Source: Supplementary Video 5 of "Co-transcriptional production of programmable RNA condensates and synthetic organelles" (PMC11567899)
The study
The authors design four-armed RNA "nanostars", each a single strand meant to fold while T7 RNA polymerase transcribes it from a DNA template. The arms end in self-complementary kissing loops designed to bind only the same design. They image what the RNA does in bulk solution and in water-in-oil droplets.

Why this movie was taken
It is the bulk test with three designs (A, B and C) transcribed in one cell-free mixture in a sealed glass capillary at 30 °C. There are no cells. Design A carries the malachite green aptamer (red), B the Broccoli aptamer, which lights up DFHBI (cyan), and C carries both (red plus cyan, so whitish). Single panel, epifluorescence, contrast enhanced over the whole stack. The printed clock runs from 0 to 42 h and counts from the start of imaging, 1–2 h after mixing. The Methods give 15 min intervals for 10 h, then 30 min, but the frame count suggests about 15 min throughout; use the clock. Scale bar 50 µm.

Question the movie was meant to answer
How does the red and cyan signal change in amount and spatial distribution over time when the three designs are transcribed together, and how do the colours relate to each other?

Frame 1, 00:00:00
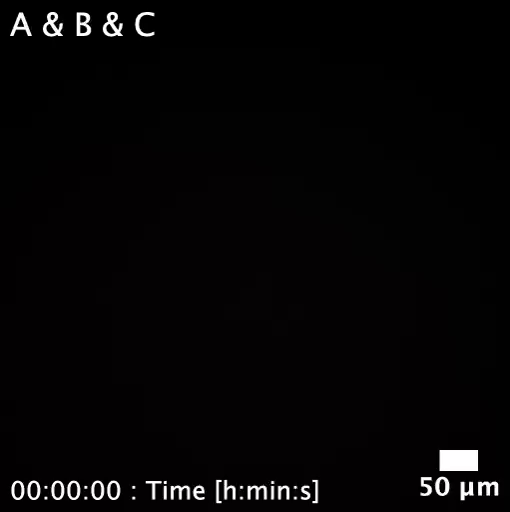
The system is a cell-free transcription mix in which T7 RNA polymerase reads three DNA templates side by side and spins out three single-stranded RNAs, each meant to fold as it emerges into a four-armed nanostar. The arms end in palindromic kissing loops, so a star can pair loop-to-loop with up to four copies of its own design. Such weak, multivalent bonds typically let RNA separate into a dense phase once enough has accumulated. The aptamers report both amount and place: malachite green aptamer marks A, Broccoli with bound DFHBI marks B, and C carries both. Because the three loop sequences are meant to ignore each other, the test is whether the RNAs sort into separate condensates or mix. Separate sorting should give bodies with one aptamer or the other, plus a class with both; mixing would give every body both signals.

At clock zero neither aptamer gives a discernible signal and no condensates are visible. The polymerase has probably been working for the 1–2 h since mixing, so this darkness does not mean that RNA is absent. Any transcripts are probably still dilute and dispersed, and contrast scaled to the whole stack would hide a faint, uniform glow.

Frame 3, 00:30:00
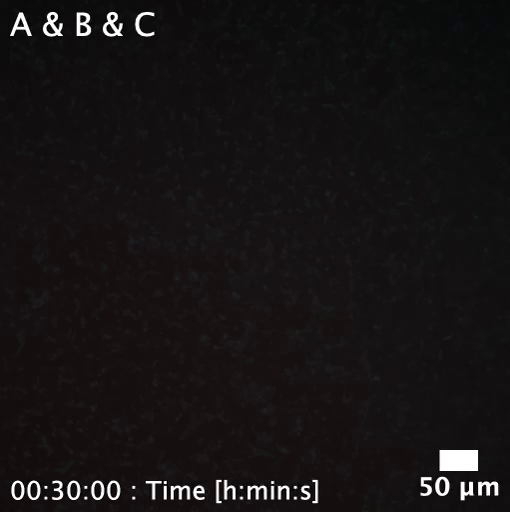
The transcripts have probably built up enough for the first RNA-rich clusters to separate from solution. A faint diffuse glow from both aptamers rises by 15 min, and by 30 min dim, short, often bent specks a few micrometres across are scattered through the whole field. That order fits polymerase raising the concentration of folded stars until their kissing loops hold together faster than they come apart. The specks appear almost everywhere within about 15 min, with no spreading front, which suggests nucleation at many independent sites in a well-mixed solution.

The malachite green signal rises as fast as Broccoli, mostly as uneven haze, and the specks look pale rather than Broccoli-only. In this study's companion movies, C transcribed alone starts as just such short, bent, pale specks. C is therefore a good candidate for what condenses first, with B or both together still possible. At this faintness, video compression can mix the two colours, so their composition and any sorting cannot yet be judged.

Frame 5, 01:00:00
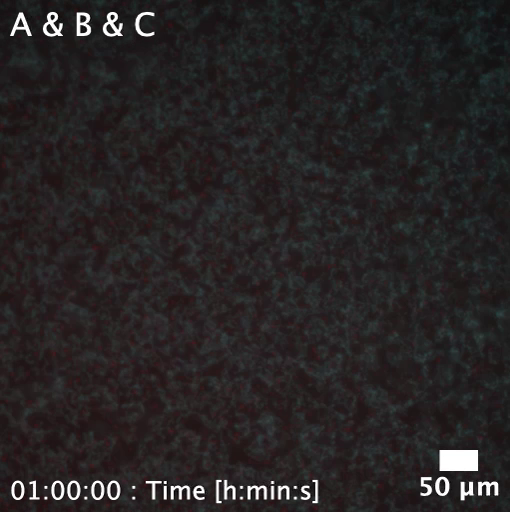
C is probably building the first large structure here: the early specks have given way to a ragged, branching meshwork whose strands carry both aptamers. Pale strands a few micrometres wide are spread across the field at 45 min, and by 1 h they are brighter and more crowded. Where Broccoli is strongest, the malachite green signal also rises above its surroundings, by roughly half as much. In the companion movies, B alone and A with B form compact bodies with little or no such sharing, whereas C alone makes this same ragged mesh with both signals. Clusters of C probably collide and stick through kissing loops without fusing fully. Some B may lie among the strands. The mesh is still mobile, since its pattern at 1 h hardly matches that at 45 min.

The malachite green aptamer now also shows structure of its own: by 1 h tiny puncta dot the field, many in gaps between strands, above a rising haze. This is the first hint that A gathers apart, as loop selectivity would predict. The puncta are near the limit of this compressed image, so sorting is suggested, not established.

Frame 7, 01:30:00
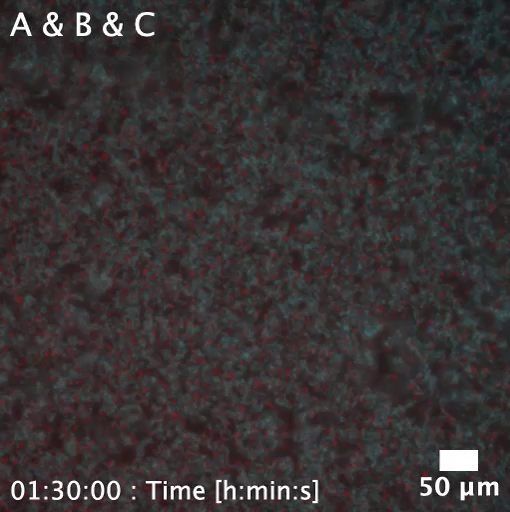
A is now gathering into compact bodies of its own, which strengthens the case that its loops recognise A and largely ignore the other stars. The malachite green puncta were barely resolvable at 1 h. They brighten by 1 h 15 min, and by 1 h 30 min they are distinct dots about 5 µm across or a little more, many lacking matching Broccoli signal. They probably grow by capturing new transcripts and by merging with neighbours.

The pale mesh also brightens and fills in, yet stays ragged, and by 1 h 30 min its pattern largely matches that of 15 min earlier, so it is beginning to arrest. Compact dots beside a ragged mesh fit the behaviour of the designs made alone: in the companion movies A and B each round up into droplets, while C stays a network. C's clusters apparently relax far more slowly than A's.

Both signals are still rising steeply, so transcription is probably continuing. Strands still carry both aptamers, as C would, although some of that could be B over out-of-focus A. The side-to-side tilt in signal balance is probably uneven illumination rather than sorting.

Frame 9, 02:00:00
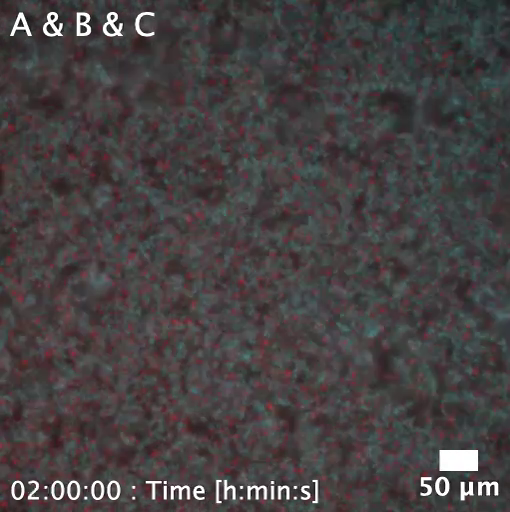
The dense RNA keeps accumulating fast, but the pale mesh now behaves more like a slowly rearranging gel than a free-flowing liquid. Both aptamer signals rise by about 30% from 1 h 30 min to 2 h, so the polymerase is probably still supplying RNA. A bright Broccoli-bearing clump and the dark gap beside it stay in place for the whole half hour while the finer texture around them shifts. That persistence fits clusters linked to one another, or resting on the capillary wall, and makes chance overlap of freely drifting clusters less likely.

A's malachite green dots remain separate and become somewhat brighter, and no merging can be claimed. Within the mesh, some patches now look Broccoli-dominated while others carry both signals. This is a first hint that B is parting from the mesh of C, since a Broccoli-only patch is what B should make. Patches with both signals suit C, though out-of-focus A over B could still contribute.

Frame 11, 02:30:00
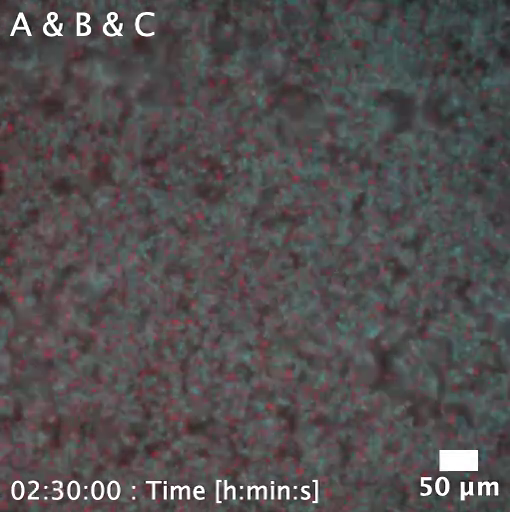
The RNA mesh is still gaining material, but its architecture has nearly locked in. Both aptamer signals rise by roughly a fifth over the half hour, while the larger dark gaps keep their places and general outlines. New transcripts are therefore probably joining, and thickening, a framework that already exists.

Several of A's dots hold position within a few micrometres from 2 h to 2 h 30 min. A free 5 µm body in watery solution should wander roughly 15–20 µm in 15 min, so these dots are probably caged by the mesh or resting on the glass, though video compression may exaggerate their stillness. The mesh is the likelier cage: in the companion movie of A and B without C, the same stars round up and merge far more freely. Caging would limit encounters between A's bodies, fitting the lack of visible merging.

A's dots stand out less, relative to their surroundings, as the haze rises, which need not mean A is dissolving. Pale patches carrying both aptamers persist, as expected of C, but overlap of A and B in depth could mimic some of them.

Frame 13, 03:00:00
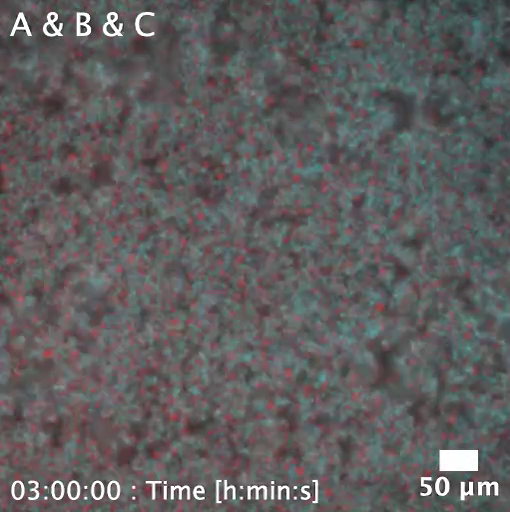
A's bodies are now gaining RNA while held in place, the clearest sign so far of growth without travel. One malachite green dot beside the large dark gap stays within a few micrometres of its place between 2 h 30 min and 3 h, yet becomes brighter, rounder and perhaps slightly larger, approaching 10 µm across. A few others also brighten, though most change little. The bright dot probably captures newly made A from solution, or absorbs A clusters too small to resolve; settling into focus could look similar. No merger between resolved dots can be identified. At 2 h 45 min the whole field is displaced by about 12 µm and at 3 h it is back, which is a stage movement, not RNA flowing.

Both signals keep rising, Broccoli a little faster (about a fifth, against about 15%), and small Broccoli-rich patches a few micrometres across stand out more from the pale mesh. They are probably B separating from C, since the brightest Broccoli structures carry ever less malachite green. The largest gaps persist, but parts of their margins fill in, so the framework is still being remodelled locally.

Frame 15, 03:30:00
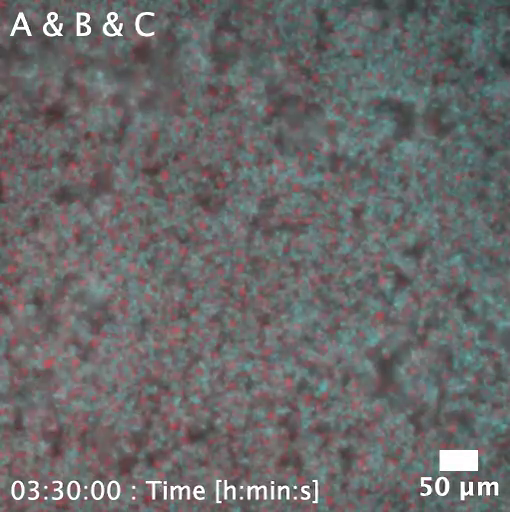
The system is coarsening slowly within a nearly fixed arrangement. More of A's malachite green bodies now stand out as rounded dots, roughly 5–10 µm across, and several look a little broader than at 3 h. They are probably still capturing new A or absorbing unresolved A clusters, though a small focus change could also sharpen them. I see no two resolved dots merging, and the bright dot beside the large gap has not kept brightening, so its growth has stalled or is now too slow to see.

Between 3 h and 3 h 15 min, dots, Broccoli patches and gaps all shift together by about 12 µm, then hold still to 3 h 30 min. This repeats the displacement that came and went at 2 h 45 min, so the stage moved again. The RNA itself keeps its spacing and does not slide.

Both signals rise by about 12–14%, so transcription is probably continuing. The mesh looks more granular, with Broccoli-rich grains beside pale ones. That fits B and C sorting locally: the Broccoli-rich grains are probably B, and the pale ones C or, in places, overlap of A and B.

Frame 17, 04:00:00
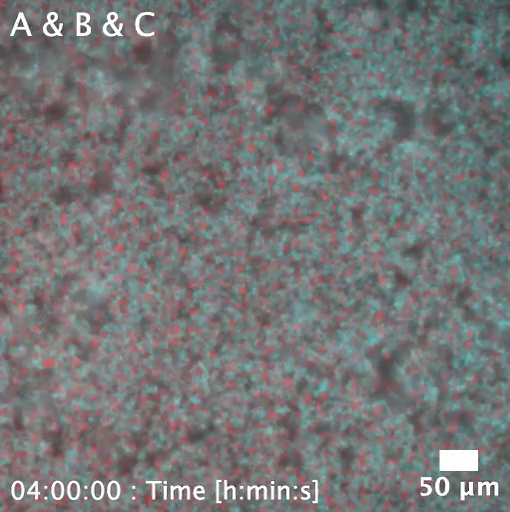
The RNA keeps accumulating inside an architecture that stays put. A's malachite green bodies, including the bright pair near the large blurred patch, hold position and spacing from 3 h 30 min to 4 h, and I see no clear growth or merging among them. Over the same half hour both aptamer signals rise by about 10–12%, spread nearly evenly across the field. No patch brightens abruptly, so the gain looks like continued transcription feeding the existing bodies rather than clumps arriving from elsewhere. Out-of-focus RNA adding haze may contribute.

Soft, blurred material remains visible above or below the sharp texture, which fits a layer resting on the glass with some RNA at other depths, since dense RNA tends to sink.

A's dots and the Broccoli-rich grains both gain brightness above their surroundings, and the two patterns overlap less than at 3 h 30 min. That fits A and B continuing to sort apart. The pale areas between them suit C's mesh, but overlap in depth keeps any one pale grain uncertain.

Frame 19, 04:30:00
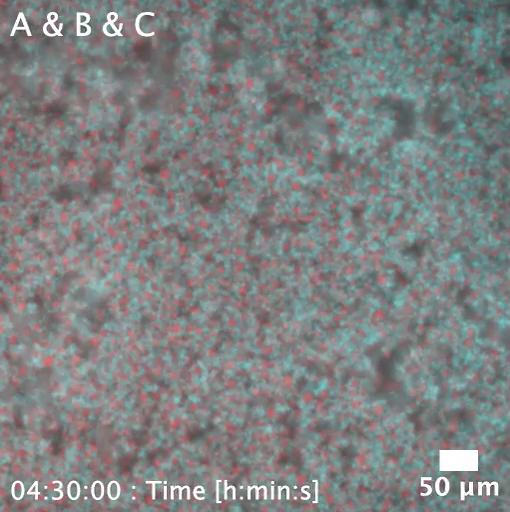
The in-focus RNA is nearly arrested, yet it is still gaining signal: its arrangement barely changes while both aptamers brighten by about 9% in this half hour. Transcription is therefore probably still feeding bodies that already exist. The whole field steps by about 2 µm at 4 h 15 min, another small stage movement. Apart from that, A's malachite green bodies keep their positions and spacing. Even closely spaced pairs stay apart, and some dots look slightly rounder or broader without clear growth.

A compact Broccoli-rich patch beside two A dots also keeps its place and irregular outline, taking up little or no malachite green signal, so it is probably B. This persistent contact without visible mixing supports selective loops for A, although arrest alone could also slow mixing.

Soft out-of-focus material around the large blurred gap brightens roughly in step with everything else, so no clump has visibly come or gone there. The pale areas remain where they were, as a mesh of C would, but overlap cannot be excluded for any one of them.

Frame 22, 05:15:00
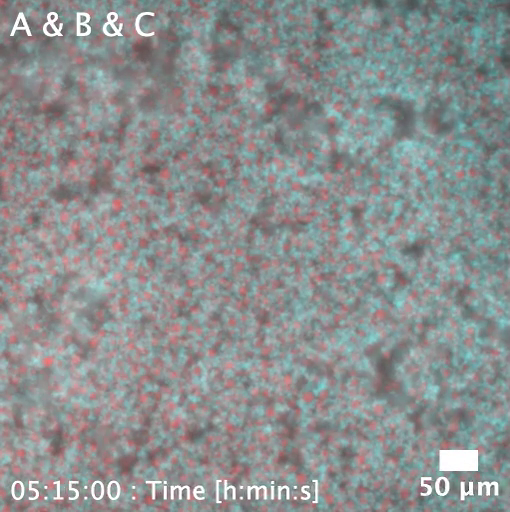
The arrested layer is still maturing locally: the RNA bodies become slightly smoother and better defined without changing neighbours. A's malachite green bodies and the main gaps hold position through 5 h 15 min. Many A dots in the Broccoli-rich region look a little rounder and stand out more clearly, and closely spaced ones remain separate. Kissing loops that open and re-pair would let stars rearrange within a body, so surface tension could round it even while its surroundings prevent travel. Slow capture of new A could add to this, though a slight focus change could too.

Both signals rise by about 11% over the 45 min, so transcription is probably continuing. The rounded patch below the paired gaps brightens more than its surroundings, which extra RNA settling there could explain. The Broccoli grains also look more distinct, with paler ones between them and A's dots. This three-way texture is what separate A, B and C would give. The two aptamers still coincide far more often than in the companion mixture of A and B alone, which fits a shared component such as C, though depth overlap may add to it.

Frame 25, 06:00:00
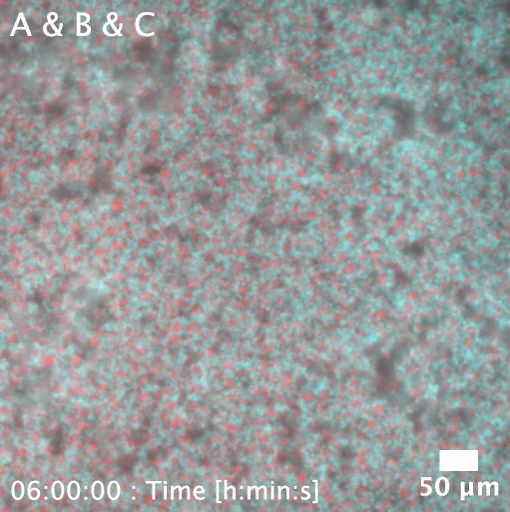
The RNA is filling in and sorting within bodies that have stopped travelling. A's malachite green dots and the main gaps keep their places through 6 h, and a few A dots near the curved gap become clearer without merging. Ripening, in which small bodies dissolve and feed larger neighbours, should make some small dots vanish. I see no clear case, so slow local capture or rearrangement is the likelier cause, although a slight focus drift could also sharpen dots.

Both signals brighten modestly, most noticeably in the pale areas, while the Broccoli-rich grains remain distinct among them. Continued transcription of C could do this, but so could more B and A at overlapping depths. The pale grains persist beside the same neighbours, which makes passing, freely drifting overlap a weaker explanation. Stationary overlap remains possible, so C is still only a probable identity.

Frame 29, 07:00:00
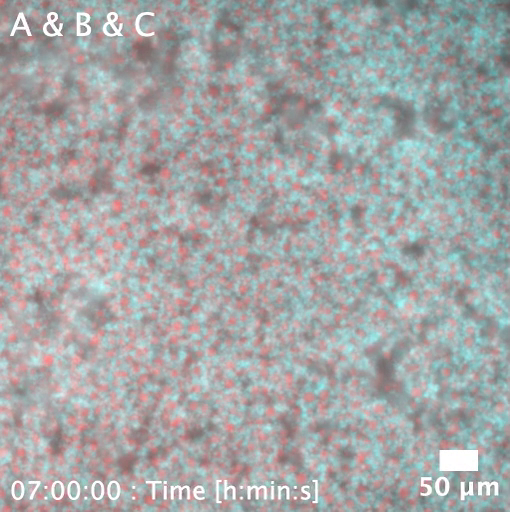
The RNA keeps gaining signal, about 8–9% from each aptamer over this hour, inside an architecture that is mostly fixed. A's malachite green bodies, the Broccoli-rich grains and the main gaps all keep their places. Transcription is therefore probably still feeding the existing bodies 8–9 h after mixing, although slower dye binding or aptamer folding could also brighten RNA already made.

One place breaks the calm. Between 6 h 15 min and 6 h 30 min a soft pale patch about 60 µm across, carrying both aptamers, brightens left of centre and then stays. One 15 min step is too abrupt and local for transcription, so a loose clump probably settled onto the layer. A clump of C would carry both aptamers, but mixed A and B would look the same. The dots beneath it remain in place.

A pair of neighbouring A dots becomes clearer and rounder yet stays two bodies. Same-design bodies should be able to fuse on contact, so other RNA probably lies between them. C's stiff mesh is the likely cage, because A and B without C merge freely in the companion movie. The pale grains persist, as C would.

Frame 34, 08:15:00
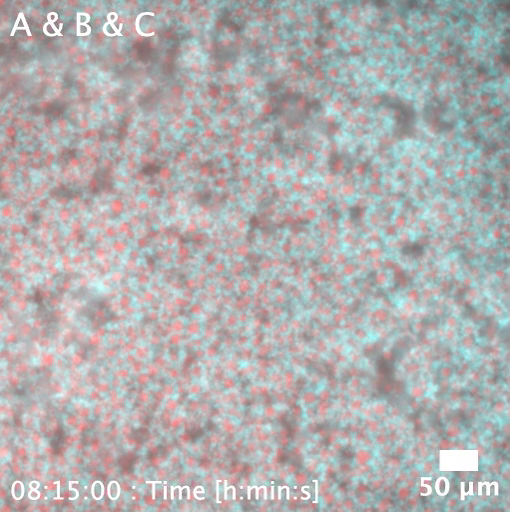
The polymerase is probably still supplying RNA, and A's bodies are slowly enlarging and rounding inside the fixed layer. By 8 h 15 min malachite green has gained about 8% and Broccoli about 5%. Many malachite green dots look a little broader and smoother while keeping their neighbours, which fits local capture of new A or relaxation of each body's surface. The main gaps also stay put, so the whole layer is neither flowing nor collapsing.

One A body among the lower gaps changes fastest. At 7 h it is a small irregular body about 14 µm long and 10 µm wide. It broadens and rounds in every frame, reaching roughly 16 by 13 µm by 8 h 15 min. Such steady broadening and rounding suggests fusion with A touching it or just beneath it, followed by surface-tension relaxation, with capture of new A adding to it. I cannot see two separate dots join.

A's dots still exclude most Broccoli signal despite hours of close packing, which further supports selective loops. The pale grains brighten slightly and keep their places, as C would, but stationary overlap is not ruled out for each one.

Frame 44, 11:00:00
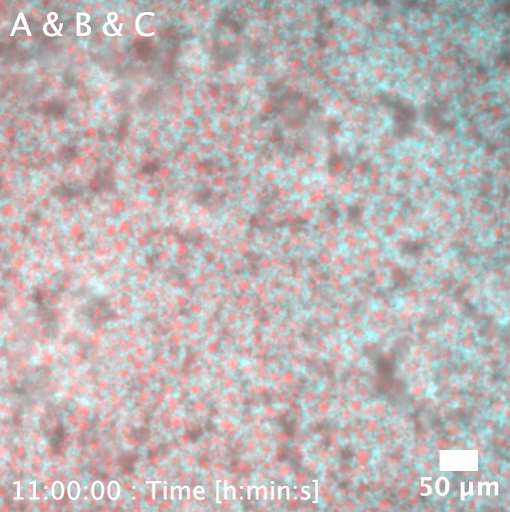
The RNA bodies are still coarsening inside an arrested layer, but now so slowly that nearly three hours bring only modest change. A's malachite green bodies look somewhat broader, rounder and better separated from the Broccoli-rich grains, while most keep their neighbours and the main gaps stay put. The change builds gradually, as expected if slow loop exchange lets stars rearrange and neighbouring clusters of the same design relax together. Overall signal rises little, so remodelling of existing RNA may now matter more than new transcription, though neither can be measured separately here.

The large A body among the lower gaps has kept its size and place since 8 h 15 min. That favours a one-off gain, by fusion or settling into focus, over steady capture.

The Broccoli-rich and pale grains also look slightly coarser. Hours of persistence beside A's dots fit three sorted phases, with the pale one probably C, but stationary overlap could still produce some of these grains.

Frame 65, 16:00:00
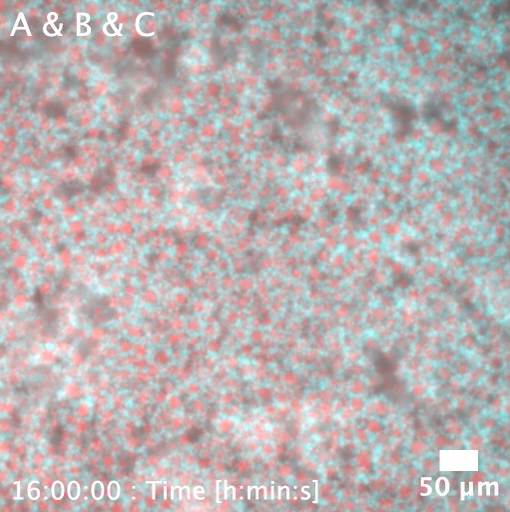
The fixed RNA layer is still coarsening very slowly, but this interval also brings sudden local arrivals. Between 11 h and 11 h 30 min a soft pale patch nearly 90 µm across brightens left of centre, beside the one that came at 6 h 30 min. Between 12 h and 12 h 30 min a larger one, about 140 by 70 µm, appears near the lower gaps and veils a dark gap. Each comes within one 30 min step, raises both aptamers equally by about 10%, and stays to 16 h. That is too abrupt and local for transcription. Loose clumps probably settled over the layer, or pieces of network slumped; C would carry both aptamers, but so would clumped A and B.

Elsewhere the main gaps persist and many A bodies keep their neighbours, though some toward the upper left cannot be matched across the five hours.

Both signals peak at about 12 h, then slip by about 3% by 16 h. Transcription has therefore probably slowed or stopped, or no longer outpaces fading of the dyes or aptamers. A's bodies look slightly broader and rounder and still exclude most Broccoli signal.

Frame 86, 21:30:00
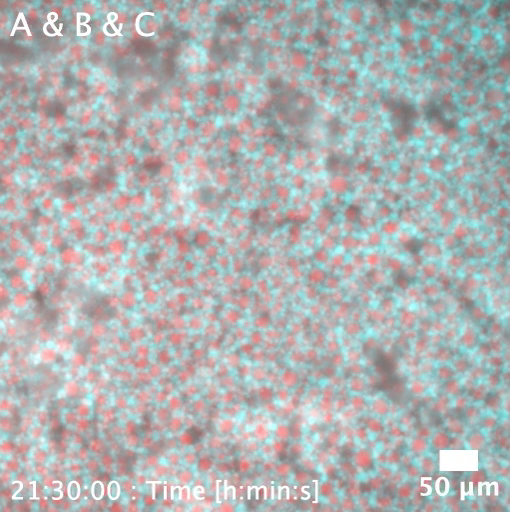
A's bodies fuse when they can meet, so their loops are still exchanging partners inside the largely arrested layer. Left of the large blurred gap toward the top, two separate A bodies, each about 10–11 µm across, edge together until 19 h. By 19 h 30 min they are one elongated body, and by 21 h 30 min it is nearly round and about 18 µm across. Joining followed by slow rounding is what a very viscous liquid does; refocusing would not join two neighbours that were both visible. More generally, A bodies become broader and slightly fewer while the main gaps stay put, so local fusion has begun to outpace new growth.

The signal balance shifts toward Broccoli only because malachite green falls, by about 5%, in A's bodies as well as in the haze; the average Broccoli signal is flat. Malachite green also fades when A stars are made unable to stick and stay dissolved in the companion movie. Dye or aptamer loss is therefore a better explanation than A moving from haze into bodies. Broccoli-rich grains nevertheless become sharper and coarser, probably B rounding up. Pale grains remain between them, consistent with C.

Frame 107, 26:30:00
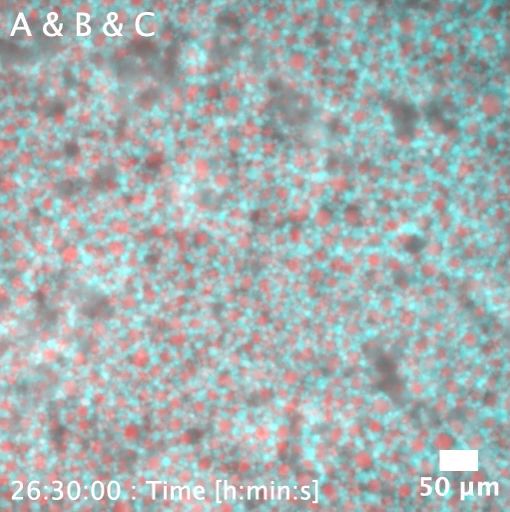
A's loops are still exchanging partners a day into the run, and one complete fusion shows it. To the right of the paired gaps two round A bodies, about 16 and 18 µm across, sit side by side until 24 h. They touch by 24 h 30 min, form a single body about 40 µm long, and shorten to roughly 28 by 24 µm by 26 h 30 min. Both partners stay visible throughout, so this is fusion followed by surface-tension rounding, and it takes about two hours. Relaxation on that scale is slow but ordinary for such RNA: a three-armed kissing-loop star relaxed with a time constant of 172 min, though at 40 °C (PMC11289419).

The B-like phase also rearranges locally: a bright Broccoli cap beside a small dark gap brightens gradually between about 22 h 30 min and 25 h as smaller grains there become one, then persists. Probably B grains fused or shifted.

Elsewhere the main gaps hold. The balance keeps drifting toward Broccoli because malachite green keeps fading, in A's bodies too. A's bodies are nevertheless larger, with the first dozen or so now above 20 µm. Pale grains persist between the two, consistent with C though not proof of it.

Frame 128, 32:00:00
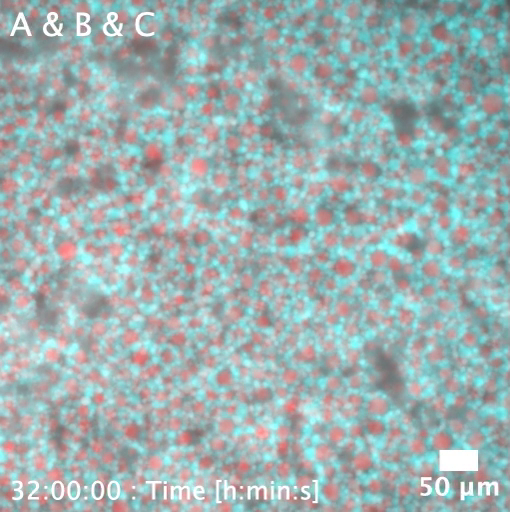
A's bodies are still fusing more than 30 h into the run, so their loops must still exchange partners. To the right of centre, below the paired A bodies, two nearly touching malachite green bodies lie as a lobed pair about 30 µm long at 26 h 30 min. They draw together into one compact, elongated body by 29 h and a nearly round one about 20 µm across by 30–32 h. The likely partners can again be seen, though blur leaves some contribution from another depth possible. Once joined, the product again rounds within a few hours, so caging by the surrounding RNA, above all C's mesh, probably limits encounters more than A's own viscosity does.

Larger, rounder A bodies also emerge elsewhere, while the main gaps hold. The Broccoli cap changes shape beside its gap, so the B-like phase can still creep. Pale haze on the left thins, and the balance stays Broccoli-weighted mainly because malachite green keeps fading while the average Broccoli signal holds. Pale grains persist, with C still their probable identity.

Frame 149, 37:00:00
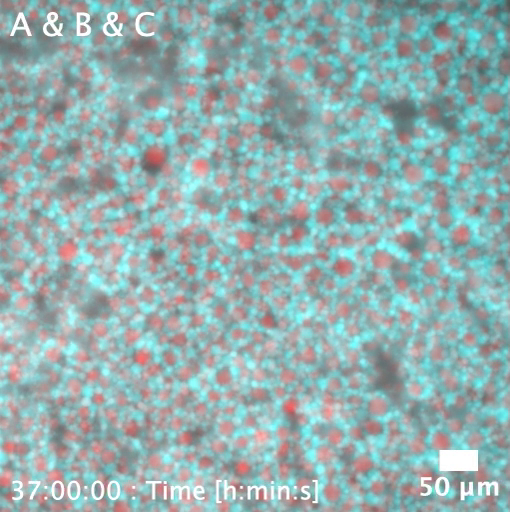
A's bodies are still merging and rounding at 37 h, so their kissing loops have not set into a permanent gel. The A body bordering a small dark gap at upper left becomes smoother and rounder, widening gradually from about 18 to 22 µm by 34 h 30 min, then changes little. If it is near-spherical, its volume has risen by roughly four-fifths, so absorbing hidden A neighbours is likelier than capturing new transcripts. It also sharpens at the start, so refocusing could contribute. Near the centre, another A body about 20 µm across becomes clearer between 33 h 30 min and 34 h 30 min, probably by local fusion or a move into focus. Farther right, two adjacent A bodies give way to one broader body, also a likely fusion.

Elsewhere the main gaps and many A bodies hold position, so coarsening remains local. Broccoli-rich grains look slightly rounder and better defined, suggesting the B-like phase relaxes too. Pale grains persist beside both, as C would, but overlap in depth still prevents firm assignment of single grains.

